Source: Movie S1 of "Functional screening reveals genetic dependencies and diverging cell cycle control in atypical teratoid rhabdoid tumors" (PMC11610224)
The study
The authors use genome-wide CRISPR screens and drug tests in human cell lines from ATRT, a childhood brain tumor, to study which genes and drugs affect their growth and cell cycle. One gene followed up is AMBRA1, which encodes a substrate receptor of a ubiquitin ligase.

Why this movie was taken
It is the vehicle (DMSO) condition in a test of LY3295668, an inhibitor of the mitotic kinase Aurora A (AURKA); no inhibitor is present here. The cells are BT12, a human ATRT line, with AMBRA1 knocked out by CRISPR (sgAMBRA1). Companion movies show the same cells with 200 nM inhibitor, and a second ATRT line, CHLA06. Live cells in a chambered coverglass were filmed by phase contrast with a 20x objective. There is one greyscale panel and no fluorescent marker. Frames are 20 min apart for 60 h (181 frames). Scale bar 38 µm. For the analysis, 50 cells per line and condition were tracked by hand or eye in ImageJ (exact procedure not stated).

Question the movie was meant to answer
How do these cells behave and divide without the inhibitor, and how long does each spend in mitosis?

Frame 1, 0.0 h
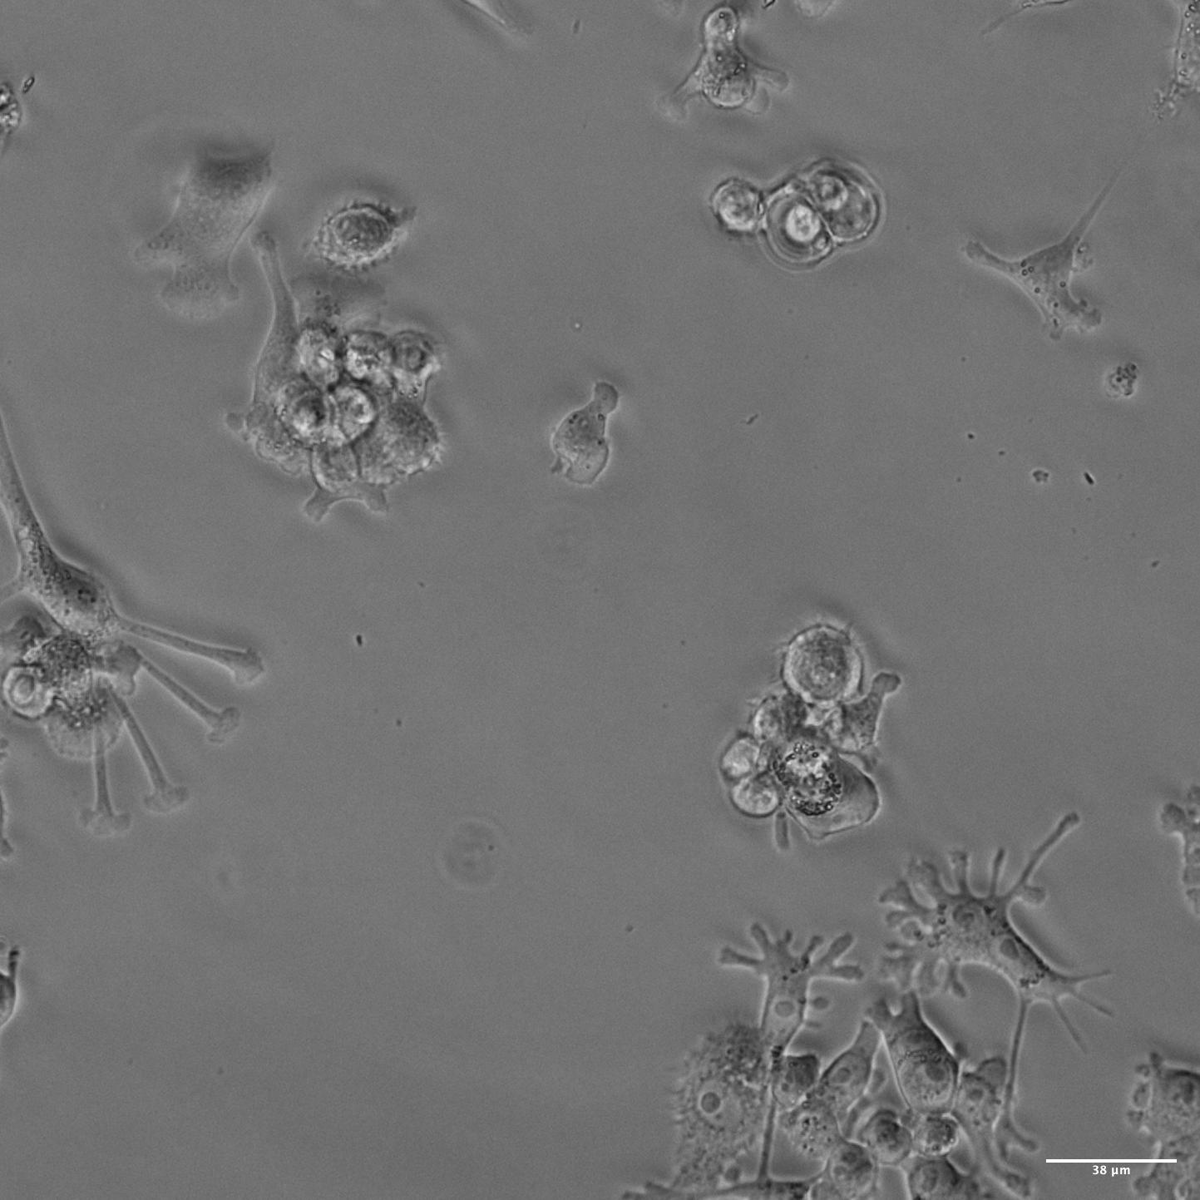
These are BT12 cells, a human ATRT line; such tumors typically lack SMARCB1, a chromatin-remodelling subunit. Here AMBRA1 is also knocked out. In other cells, AMBRA1 directs the CUL4-DDB1 ligase to destroy D-type cyclins, so its loss should raise cyclin D, strengthen CDK4/6 activity and ease entry into S phase. Aurora A acts later, maturing centrosomes and building the bipolar spindle. With only DMSO present, Aurora A should work normally, giving the baseline mitotic duration against which its inhibition is judged. An adherent cell usually rounds up to divide, then splits and respreads, so rounding and cleavage can time mitosis without a marker.

The culture is sparse and mixed in shape. Many cells are in interphase, spread on the glass with visible nuclei and nucleoli; several extend long, club-ended processes that probably anchor or explore. Others cling together in clumps, where cell-cell adhesion seems to compete with spreading. The large round cell atop the lower clump, with fine fibres at its edge, could be mitotic, but roundness alone could also mean weak attachment. Its coarsely granular neighbour is probably dying, and the rounded trio holds large internal bodies, either vacuoles or engulfed cells. No cell is clearly cleaving yet.

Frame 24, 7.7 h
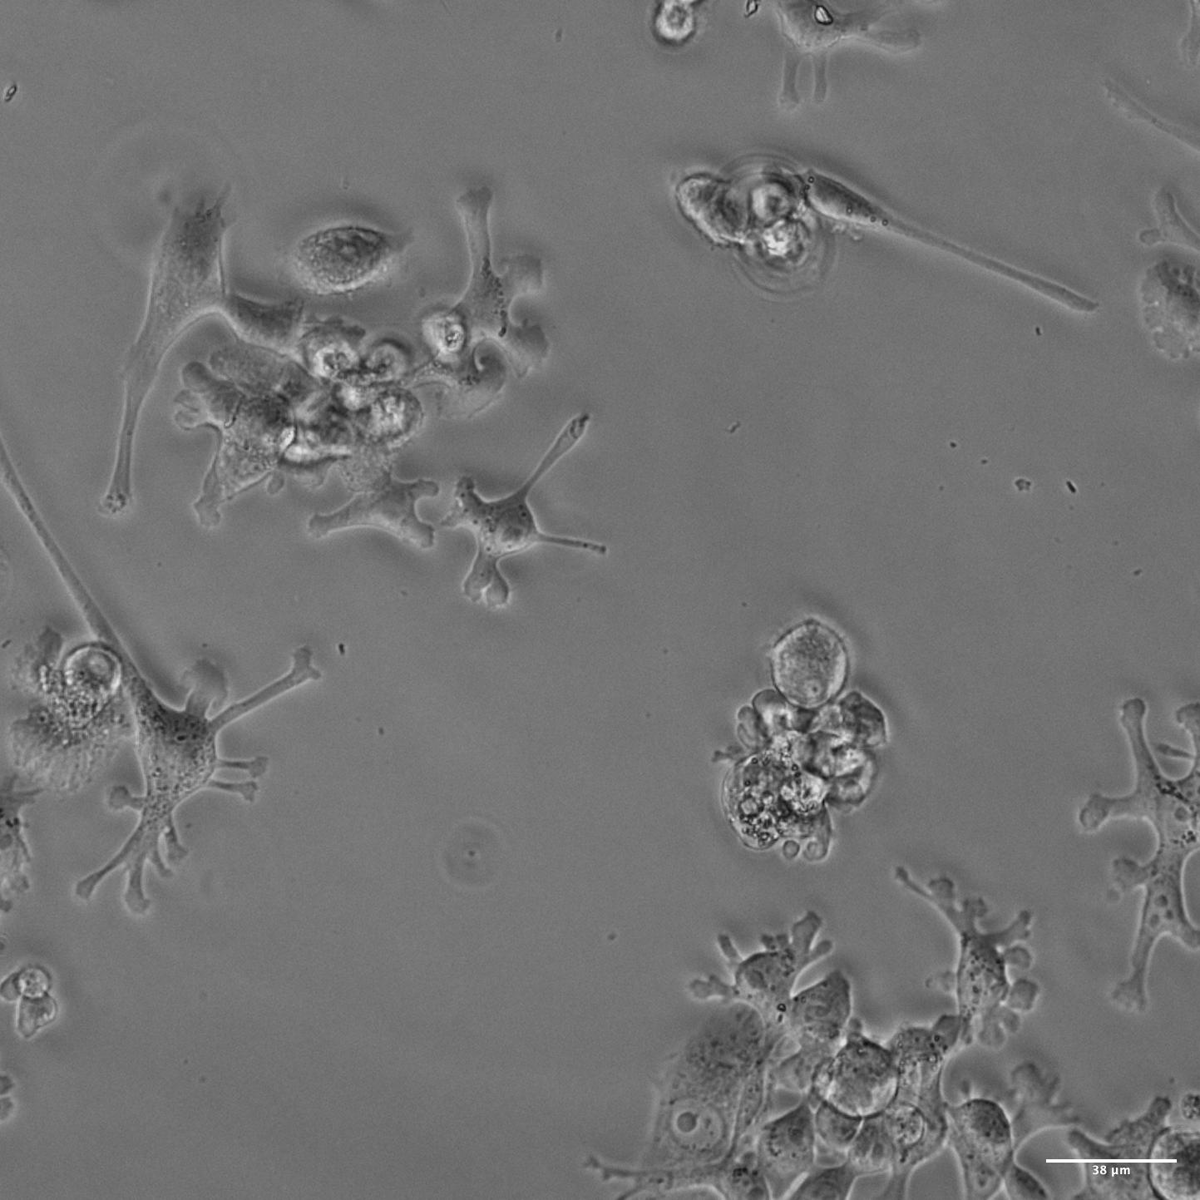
The first clear division comes just after focus returns at 3 h. In the lower colony a broad, many-fingered cell is spread at 3.3 h, pulls in to a dome by 3.7 h and by 4.0 h is two bodies that share its dark granules; both respread by about 6 h. Rounding and splitting within 40 min is what working Aurora A and a bipolar spindle should give.

Elsewhere the cells remodel adhesion and migrate. From about 3 h, members of the upper clump extend broad, club-ended lamellae, so substrate traction, probably actin- and integrin-driven, begins to outcompete cell-cell adhesion. The small isolated cell becomes multipolar and approaches them. In the branched cell at the left, the body advances toward its leading processes, leaving a drawn-out tail, which suggests forward traction with slow rear release.

The large round cell atop the lower clump stays round without cleaving. Poor attachment is likelier than mitosis, though arrest is possible. Its granular neighbour looks vacuolated, consistent with degeneration. In the lower colony, a cell cupping a round neighbour shares one outline with it by 5.3 h, perhaps a cell-in-cell pair.

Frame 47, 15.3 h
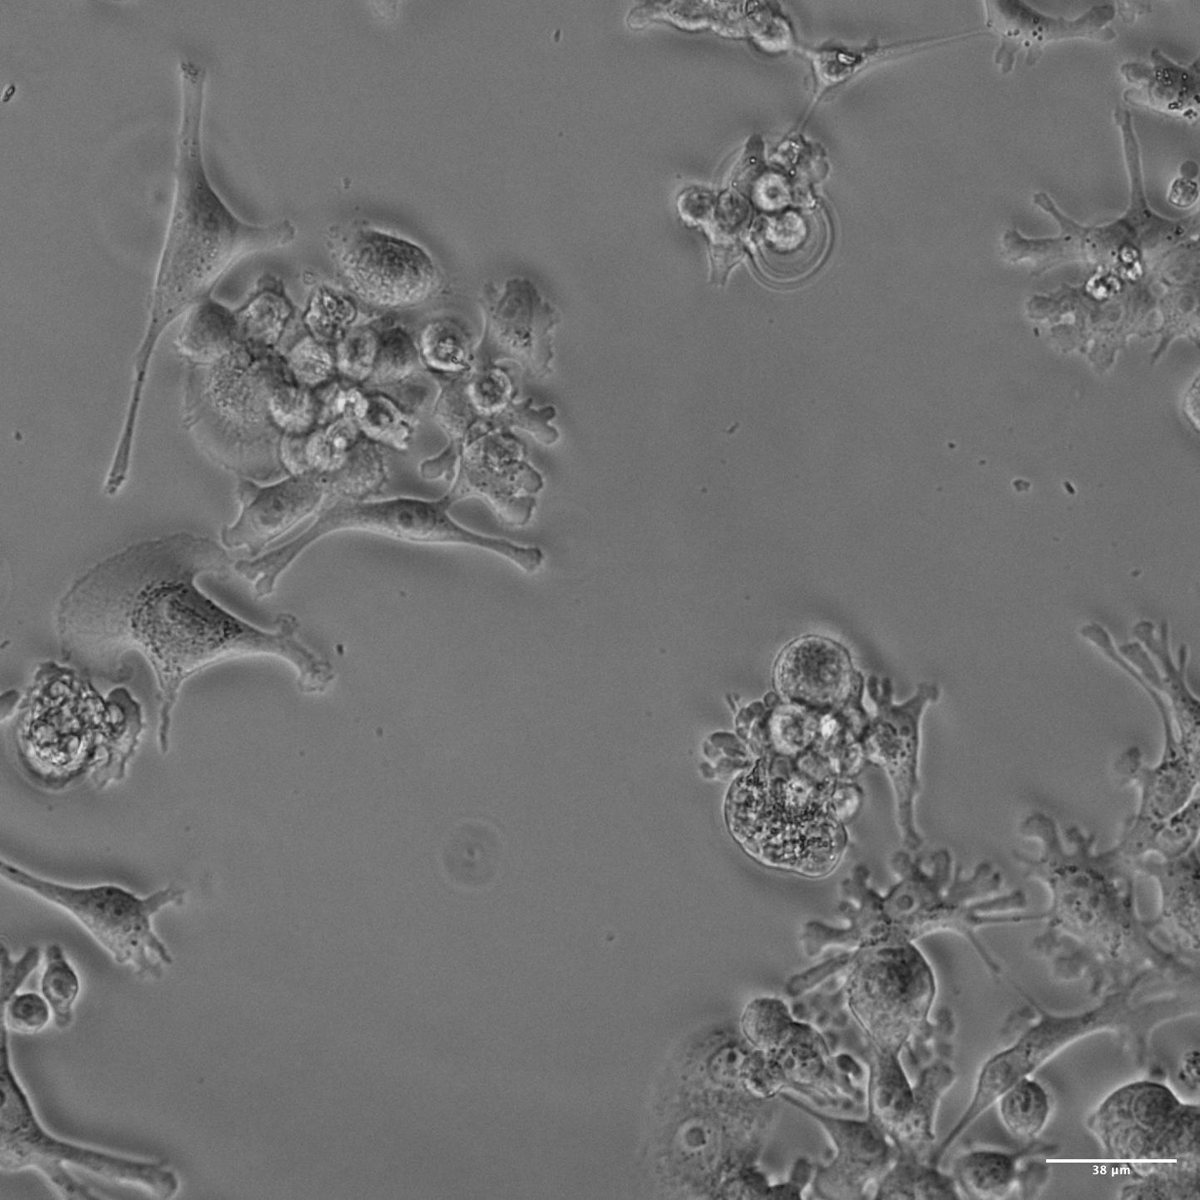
Two neighbouring cells beside the upper clump, the multipolar cell and a forked one, divide almost together. Both are spread at 12.3 h, both are domes at 12.7 h, and by 13.0 h small rounded cells lie in their places; by 13.3 h these sit as two pairs and soon regain lamellae. In the lower colony a fingered cell does likewise: spread at 8.0 h, domed at 8.3 h, and two granule-carrying bodies by about 9.3 h. Division within about an hour fits a bipolar spindle with working Aurora A. A larger rim cell rounds at 11.7–12.0 h, but overlap hides its outcome; by 15 h a large cell spreads a broad lamella there.

One rim cell breaks into blebs between 10.3 and 10.7 h and shrinks to a refractile fragment, probably apoptosis.

The branched cell at the left abandons several thin processes for one broad lamella, which emerges after about 9 h, while its tail thins and is gone by 14 h. This repolarization is probably driven by Rac and Arp2/3.

The large round cell on the lower clump is still uncleaved, while its vacuolated neighbour and another cell at the left grow more granular.

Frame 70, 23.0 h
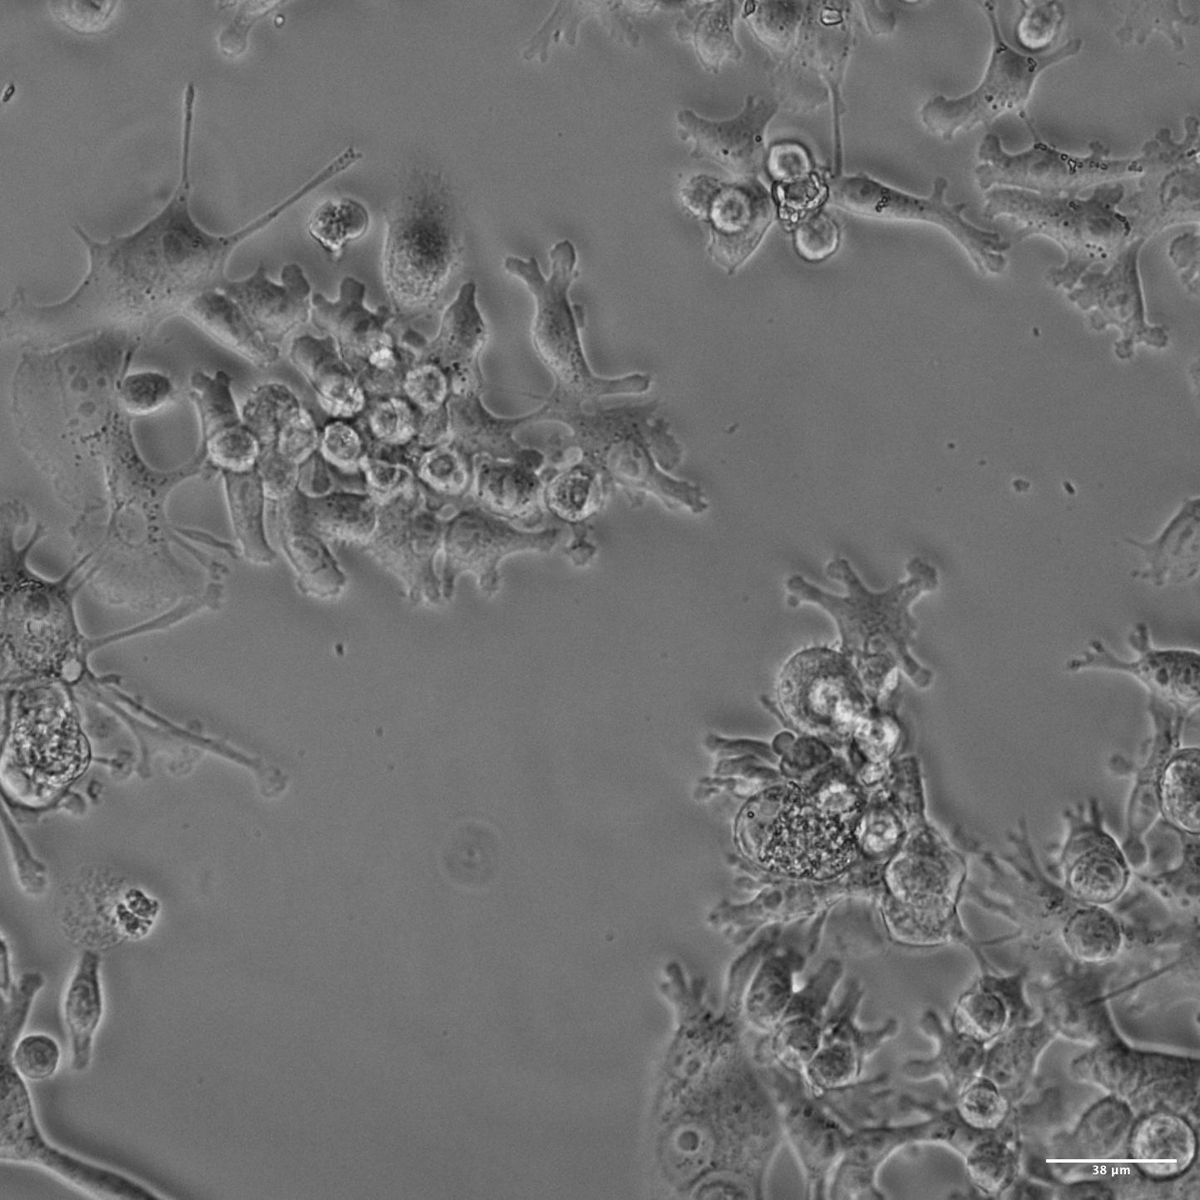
The spindle-shaped cell at the upper clump's lower edge divides. It is still fully extended at 17.3 h, thickens to a short lens at 17.7 h, is two equal rounded cells side by side at 18.0 h, and both respread with club-ended feet by 18.7–19.3 h. Entry to separation in about 40 min, with two similar daughters, is what a bipolar spindle and working Aurora A should give. A flatter neighbour at the same edge draws into a dome at 17.0 h and is replaced by smaller rounded cells by 17.7 h, a probable second division.

The clump is opening into a colony: peripheral cells send lamellae outward and form a spread rim by 21–23 h, partly with these daughters, while rounded cells stay piled in the centre. Substrate traction is again winning over cell-cell adhesion.

The branched cell withdraws its broad lamella and moves away, trailing thin processes. A granular cell beside the colony is isolated by 18 h and then shrinks, probably dying. The large round cell remains uncleaved and its vacuolated neighbour intact, so that degeneration, if real, is slow.

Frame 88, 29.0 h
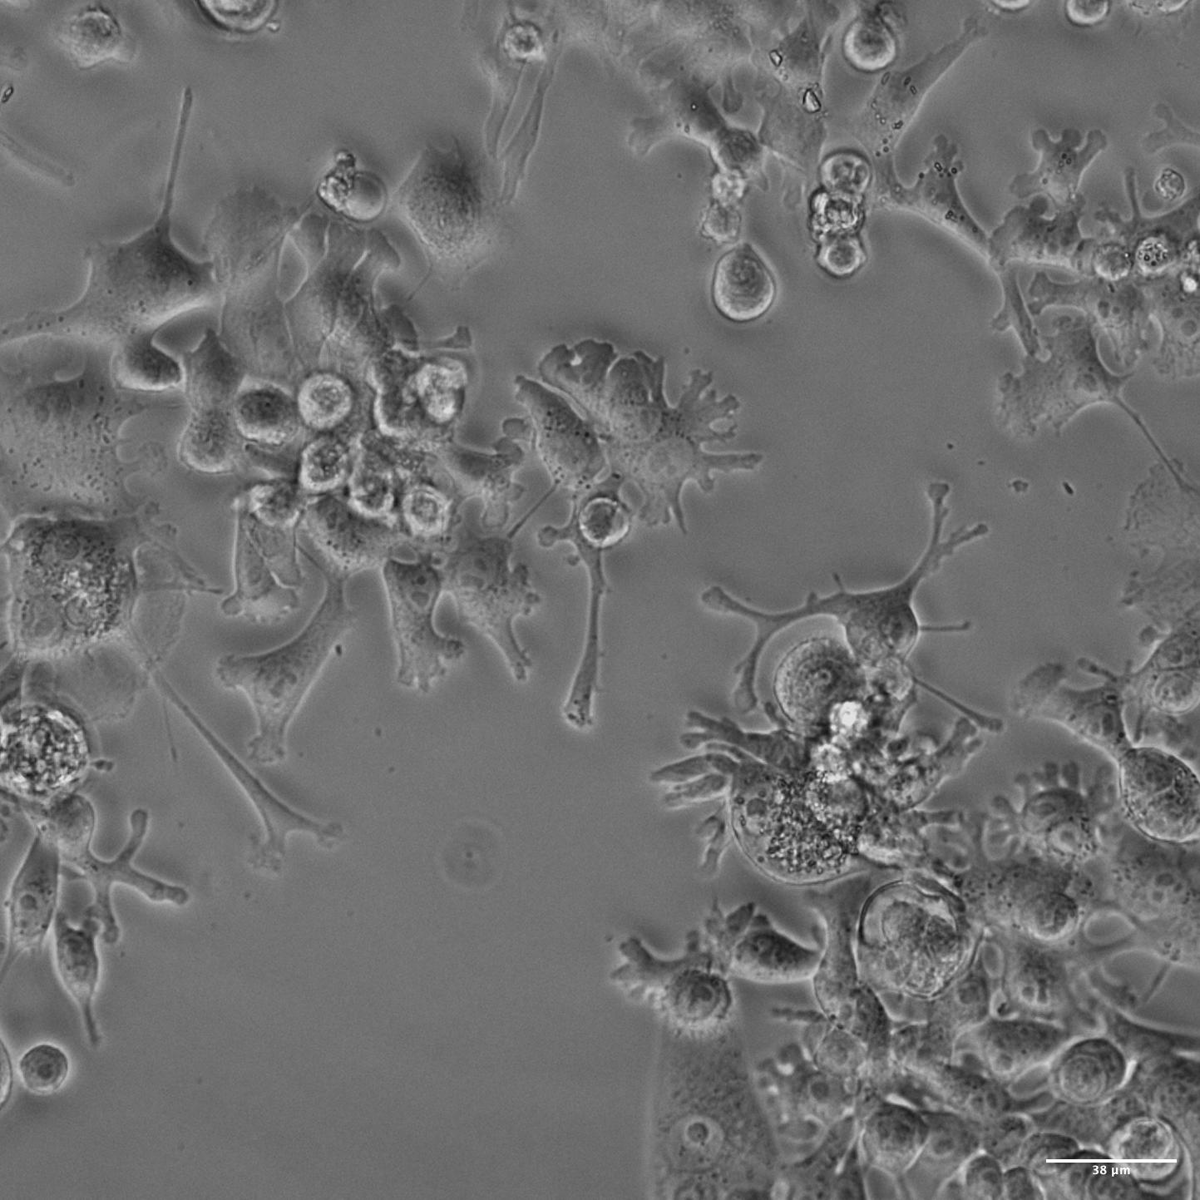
The most telling change is in the lower colony, where a two-lobed mass beneath the degenerating vacuolated cell rounds up by about 25–26 h. By 28–29 h it has a clear peripheral space around lobed internal bodies. This could be one cell engulfing another (entosis) or large vacuoles swelling; it does not look like mitosis, since no cleavage follows.

The upper colony keeps dispersing: rim cells crawl away on broad, club-ended lamellae, fewer rounded cells stay piled in the centre, and bare gaps open between cells. Traction still outcompetes cohesion there, while the lower colony becomes more crowded, through growth, immigration or both.

The forked spindle cell beside the upper colony divides. It shortens to a lemon shape at 27.0 h and a smooth dome at 27.3 h; at 27.7 h two bodies occupy its place, and both respread into the adjoining fan by 28.3–28.7 h. The large round cell is still uncleaved but shows a nucleus with a nucleolus at about 28 h, so it is in interphase rather than held in mitosis. Small refractile neighbours look compact, probably dying.

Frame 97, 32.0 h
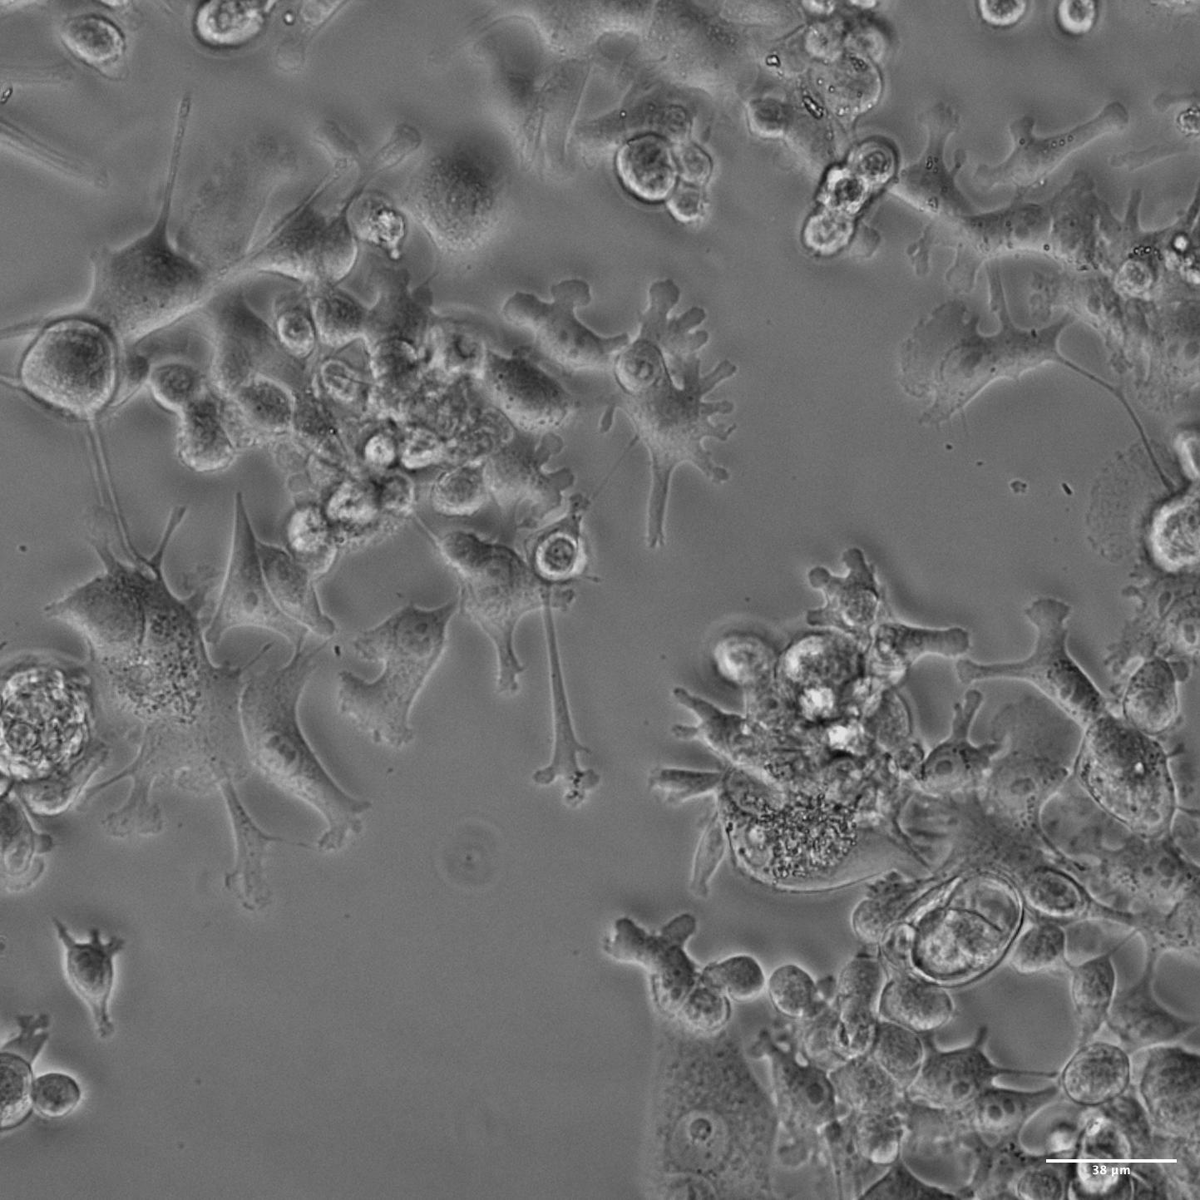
Several cells enter mitosis, and one is caught in cleavage. The multipolar cell on the lower clump is spread at 29.0 h, a dome at 29.3 h, and at 29.7 h a smooth figure-of-eight with a waist between two lobes, as a contracting actomyosin ring would make. By 30.0 h there are two bodies, and by 30.3–30.7 h both are respreading with club-ended lamellae. A many-fingered cell at the lower colony's outer edge follows the same course: spread at 30.0 h, domed at 30.3 h, two at 30.7 h. Each takes about 40 min, as working Aurora A should allow.

Beside the upper colony, a broad flat cell contracts from about 30.7 h, becomes a teardrop by 31.3 h and is a smooth dome at 32 h, tethered by thin strands that look like retraction fibres. Mitotic rounding, in which focal adhesions disassemble while cortical tension rises, would explain this.

The long-uncleaved round cell stays in place while refractile rounded cells pile onto it. The enclosed bodies in the lower colony persist within a now oval, partitioned space, favouring entosis or vacuolation over mitosis.

